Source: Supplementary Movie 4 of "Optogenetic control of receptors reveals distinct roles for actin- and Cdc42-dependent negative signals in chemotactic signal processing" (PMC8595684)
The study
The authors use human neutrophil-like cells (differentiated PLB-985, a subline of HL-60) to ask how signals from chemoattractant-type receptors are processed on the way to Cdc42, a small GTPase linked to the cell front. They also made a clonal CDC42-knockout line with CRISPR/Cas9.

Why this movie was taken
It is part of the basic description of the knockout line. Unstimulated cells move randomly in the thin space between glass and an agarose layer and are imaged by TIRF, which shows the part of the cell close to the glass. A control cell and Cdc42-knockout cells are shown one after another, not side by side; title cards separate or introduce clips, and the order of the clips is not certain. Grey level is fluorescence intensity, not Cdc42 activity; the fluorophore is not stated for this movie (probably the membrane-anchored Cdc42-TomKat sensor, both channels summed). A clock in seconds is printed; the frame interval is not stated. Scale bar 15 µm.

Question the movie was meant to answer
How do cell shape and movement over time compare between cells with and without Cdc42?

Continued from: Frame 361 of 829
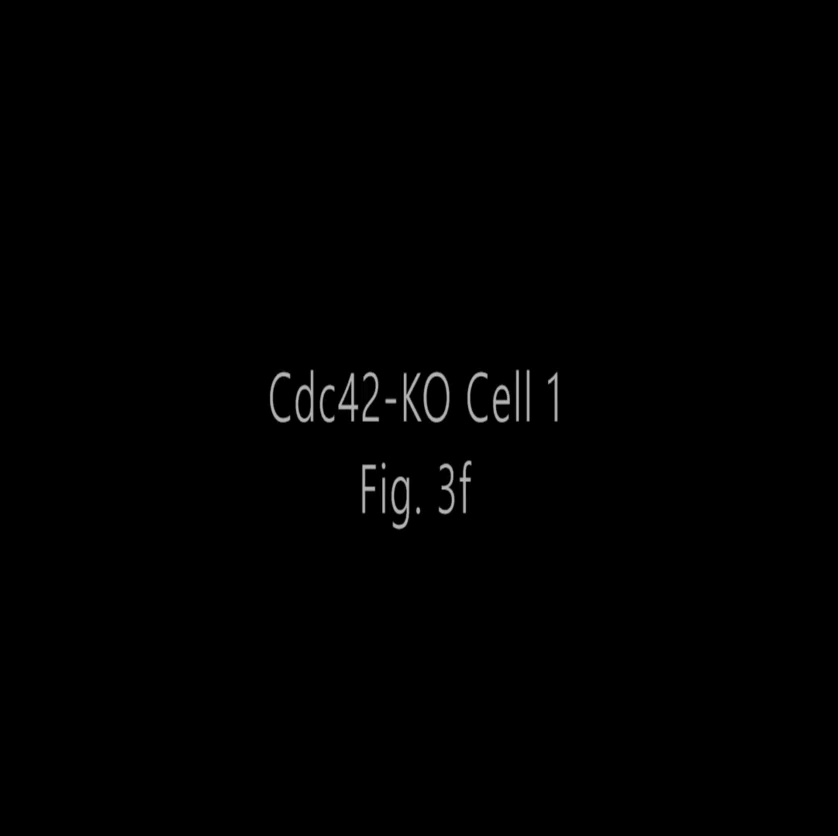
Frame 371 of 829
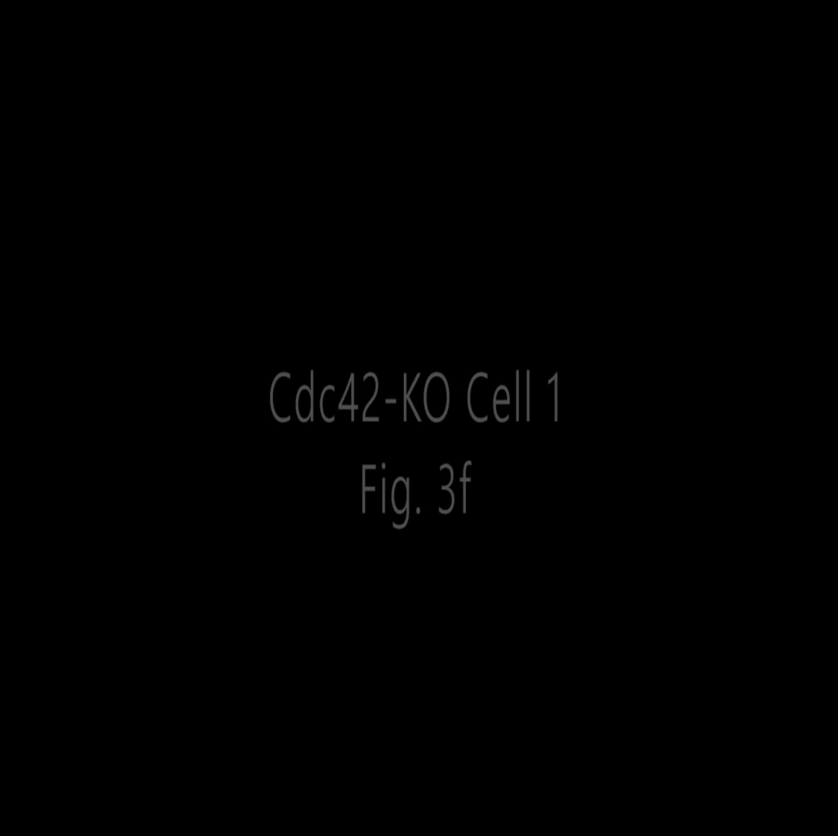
The first Cdc42-knockout cell is still out of view: its title card has only faded further, so this interval adds nothing about how a neutrophil-like cell polarises without Cdc42.

One further distinction will help once it appears. In other work on neutrophil-like cells, a tether forming between two parts of a stretched cell did not stop the front from suppressing rivals through membrane tension, so physical coupling can carry that competition. If the knockout cell's fronts alternate, one drawing back as another surges, some coupling through tension or shared actin components probably survives and what is missing is a lasting winner. If they advance and retract independently, the coupling itself is probably weak. Footprint shape cannot measure tension, so either reading would remain an inference from timing.

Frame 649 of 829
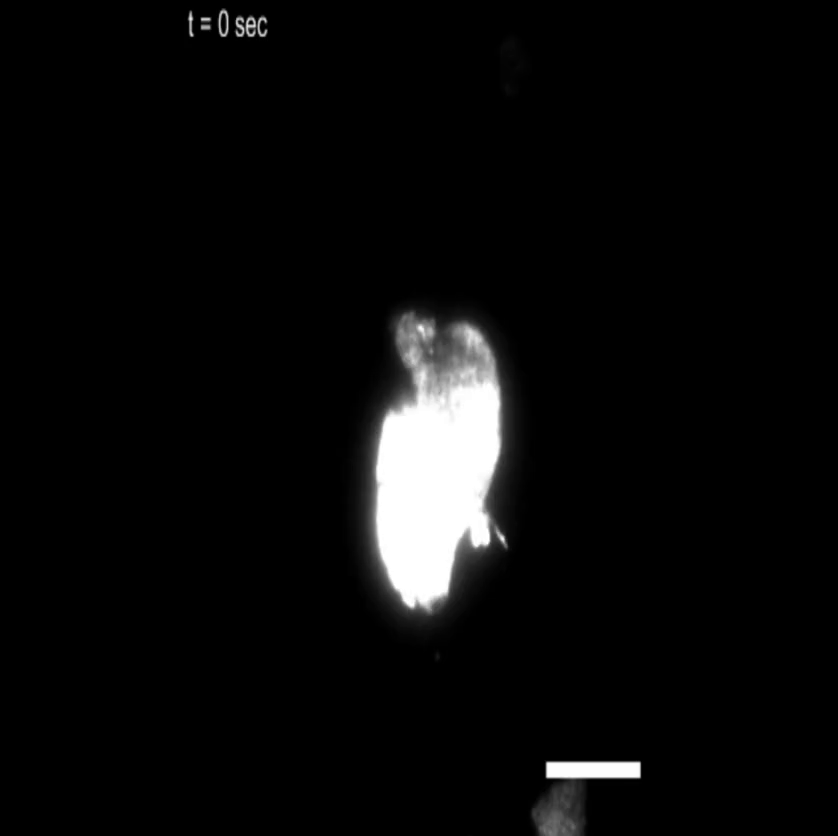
The first Cdc42-knockout cell can build a strong front and crawl, but then loses that polarity and turns back on itself. It starts drawn out, a flat pad joined to the body by a thin neck, with an arm at the far end. The pad sends out one narrow process, then shrinks and is pulled in by about 65 s, leaving retraction fibres. Meanwhile the body's flank ruffles, and from about 36 s it grows into a broad lamellipodium, probably Rac- and Arp2/3-driven, that carries the cell steadily: 24 µm net in 105 s.

From about 100 s that front breaks up. One corner pushes out an arm that stalls and thins to a thread, and from about 126 to 144 s two lobes advance apart, some 6 and 4 µm, while a trailing arm stays out. Then one lobe withdraws and the flank of the other sweeps back toward the trailing arm, becoming the only front by 177 s with ragged fibres behind it. Contraction clearly works, since the pad and arms are pulled in; what fails is probably the stability of one front. In another study, Cdc42-null PLB cells also migrated with broad, unstable fronts that often split (PMC10553818).

A second knockout cell, named by its own card, now appears at 0 s. It is broad and slightly elongated, with a notch between two dimmer lobes at one end, a blunt opposite end, and a side stub with a thread, probably retracting membrane. Which end leads is undecided.

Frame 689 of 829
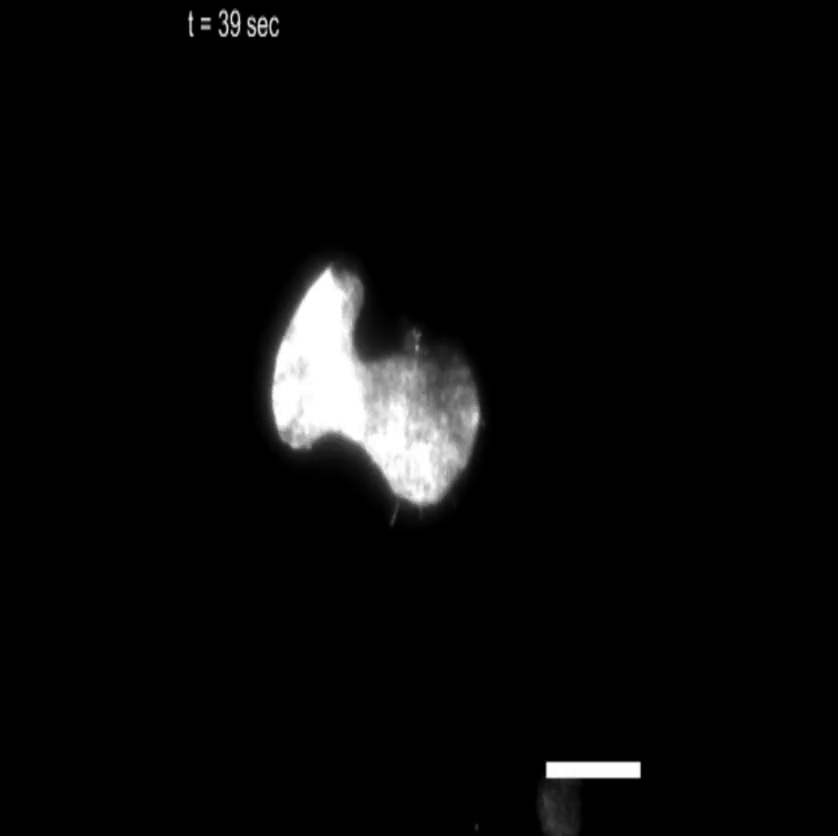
The second knockout cell replaces its polarity rather than advancing on two lasting fronts. For about 12 s it pushes in different directions: one flank grows beside the notch while the blunt end lengthens by some 3 µm. That end then narrows and collapses by 27 s, leaving retraction fibres, probably as RhoA and myosin II pull it in. The flank becomes a broad edge that advances about 16 µm sideways in 39 s, so rapid protrusion, probably Rac- and Arp2/3-driven, does not need Cdc42, as in the first knockout cell.

One lobe beside the notch was withdrawing membrane, not half of a split front: it shrinks to a stationary remnant, and the side stub vanishes too. The other lobe's outer edge draws in about 4 µm by 15 s and then holds, so it is not advancing. By 39 s a waist separates it from the new front, possibly because it is becoming the rear. Competition between ends thus still works, but the front arose from a flank, unlike the control's turn along an existing edge.

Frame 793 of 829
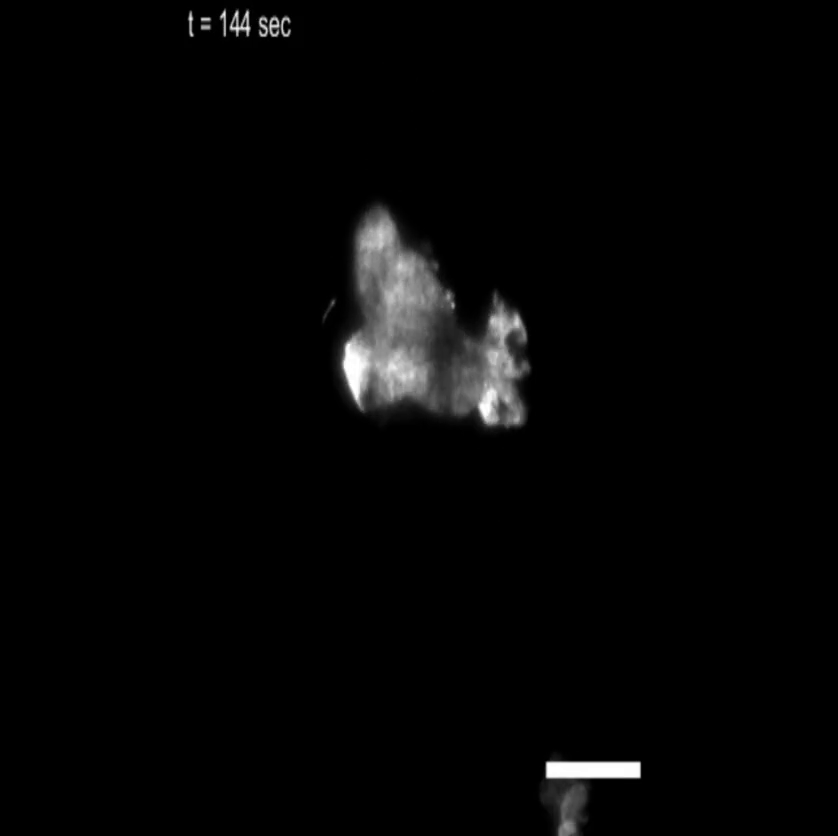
The second knockout cell keeps building fronts but cannot hold one. By 54 s the broad side edge has collapsed into a ragged margin with retraction fibres, while its upper corner surges out about 17 µm by 72 s, as fast as 30 µm per minute, drawing the cell into a long curved band. The lobe I thought might become the rear does narrow, but its tip then protrudes in small, split pieces, about 6 µm by 90 s. Over the same period the upper arm becomes necked and ragged, and afterwards it withdraws about 13 µm. From about 123 s another flank edge grows, and by 144 s it and the lobed former rear point in opposite directions.

The body has shifted only about 10 µm in this 105 s, against the control's 42 µm, although its path is some 27 µm long. Rac-driven actin growth is therefore probably intact, while front persistence and suppression at the rear and flanks fail, perhaps through misplaced or weak myosin contraction there. The near-alternation of the ends suggests some coupling survives through tension or shared components. This supports the "multiple cell fronts" label, but more as front turnover than in the first knockout cell, which kept one front for about a minute.

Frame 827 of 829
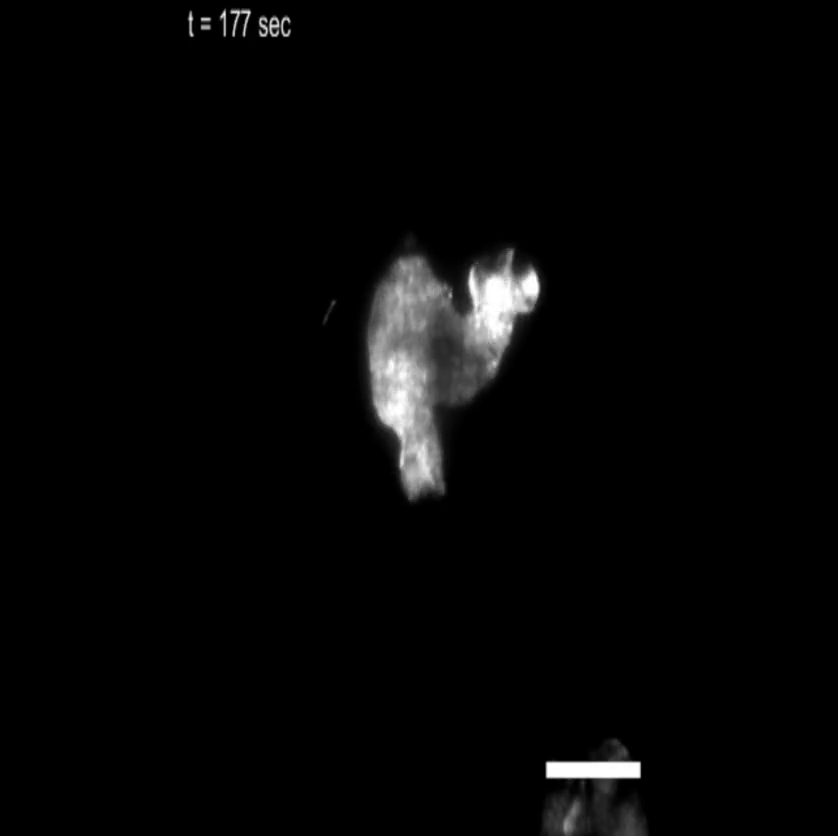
The second knockout cell now advances two separate fronts at once and still goes almost nowhere. The flank edge seen at 144 s fails: it shrinks from about 156 s and is gone by 168 s, while the neighbouring lower margin pushes out about 8 µm by 171 s, at first broadly, then behind a thin leading process that the arm fills in by 174 s. Meanwhile the lobed former rear drops its lower corner and swings its tip about 5 µm the opposite way. The upper arm keeps withdrawing and rounds off, probably by myosin contraction.

Actin-driven protrusion therefore remains fast without Cdc42, but neither front suppresses the other. Their simultaneous advance weakens my reading that the ends mostly alternate, although the flank's collapse suggests that local competition persists. The overlap lasts roughly 27 s, similar to the lobes that moved apart in the first knockout cell and no longer than the control's 36 s, and the clip is ending with the contest unresolved. The stronger evidence is repeated front replacement: the body ends only about 10 µm from where it began after a path of some 47 µm in 177 s.

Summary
A neutrophil-like cell crawls by pushing out a front, generally through Rac-driven branched actin, while RhoA and myosin II retract its sides and rear. Competition between fronts normally leaves one winner. The control cell, with Cdc42, starts lobed at 0 s, fuses two lobes and loses a third to form one broad lamellipodium by about 36 s, then turns from about 45–50 s by shifting growth along that edge with its tail following. Its body covers roughly 42 µm in 105 s, nearly along its whole path.

Both knockout cells also protrude quickly. The first reels in a flat pad, crawls on a broad lamellipodium from about 36 s and gains 24 µm in 105 s. Its front then breaks into arms and two lobes that move apart, and by 177 s a single new front faces back the way it came. The second never keeps a front: its blunt end extends for 12 s and collapses by 27 s, a flank edge advances 16 µm by 39 s and fails by 54 s, its upper corner surges 17 µm by 72 s, and the former rear and another flank protrude later. It ends about 10 µm from its start. Cdc42 therefore seems dispensable for protrusion and even for a temporary front, but probably helps keep one front dominant.

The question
The movie answers partly. The control resolves its lobes and travels with one front and a trailing rear (frames 181–287, 0–105 s). The first knockout cell moves almost as straight as the control for about 135 s but at roughly half the net speed, then splits and reverses (frames 379–557, 0–177 s). The second changes front repeatedly and makes little headway (frames 649–829, 0–177 s), with net travel about a fifth of its path. The contrast fits "multiple cell fronts", but front replacement is clearer than long coexistence, because lobes advance apart for only about 20–30 s in each cell. Another study also reports broad, unstable, often splitting fronts in Cdc42-null PLB cells that can still polarise Rac (PMC10553818). With one control, two chosen knockout cells, a shorter control clip and no rescue, frequency and cause remain open here.

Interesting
1. In both knockout cells a flank or former rear becomes a front (first cell by 177 s, second by 90 s). Yet pads, arms and edges are still pulled in with retraction fibres, so contraction is probably misplaced rather than absent. Depleting Cdc42 in PLB-985 cells elsewhere reduced RhoA at the front and gave multiple pseudopods (PMC11795228). I am confident of the reversals, only moderately of the cause. Imaging a RhoA sensor and myosin light chain, with CDC42 re-expression, would test it.

2. One flank edge of the second knockout cell collapses by 168 s while the neighbouring margin advances, yet the distant lobed arm protrudes at the same time. Competition may survive locally but fail across the cell. Confidence is low, from one episode. Tether-pulling tension measurements at both ends, or local optogenetic Rac activation at one front while watching the other, would test it.

3. At 177 s that lobed arm has a rounded tip with bright rims, and a dimmer zone separates it from the body. The tip could be a bleb or a ruffle, and the dim zone membrane lifted off the glass, so the arm may move by another mechanism; confined neutrophils lacking WAVE can advance by blebs (PMC6805013). Confidence is low, since TIRF reports distance from the glass. Actin and membrane markers with confocal stacks would distinguish them.

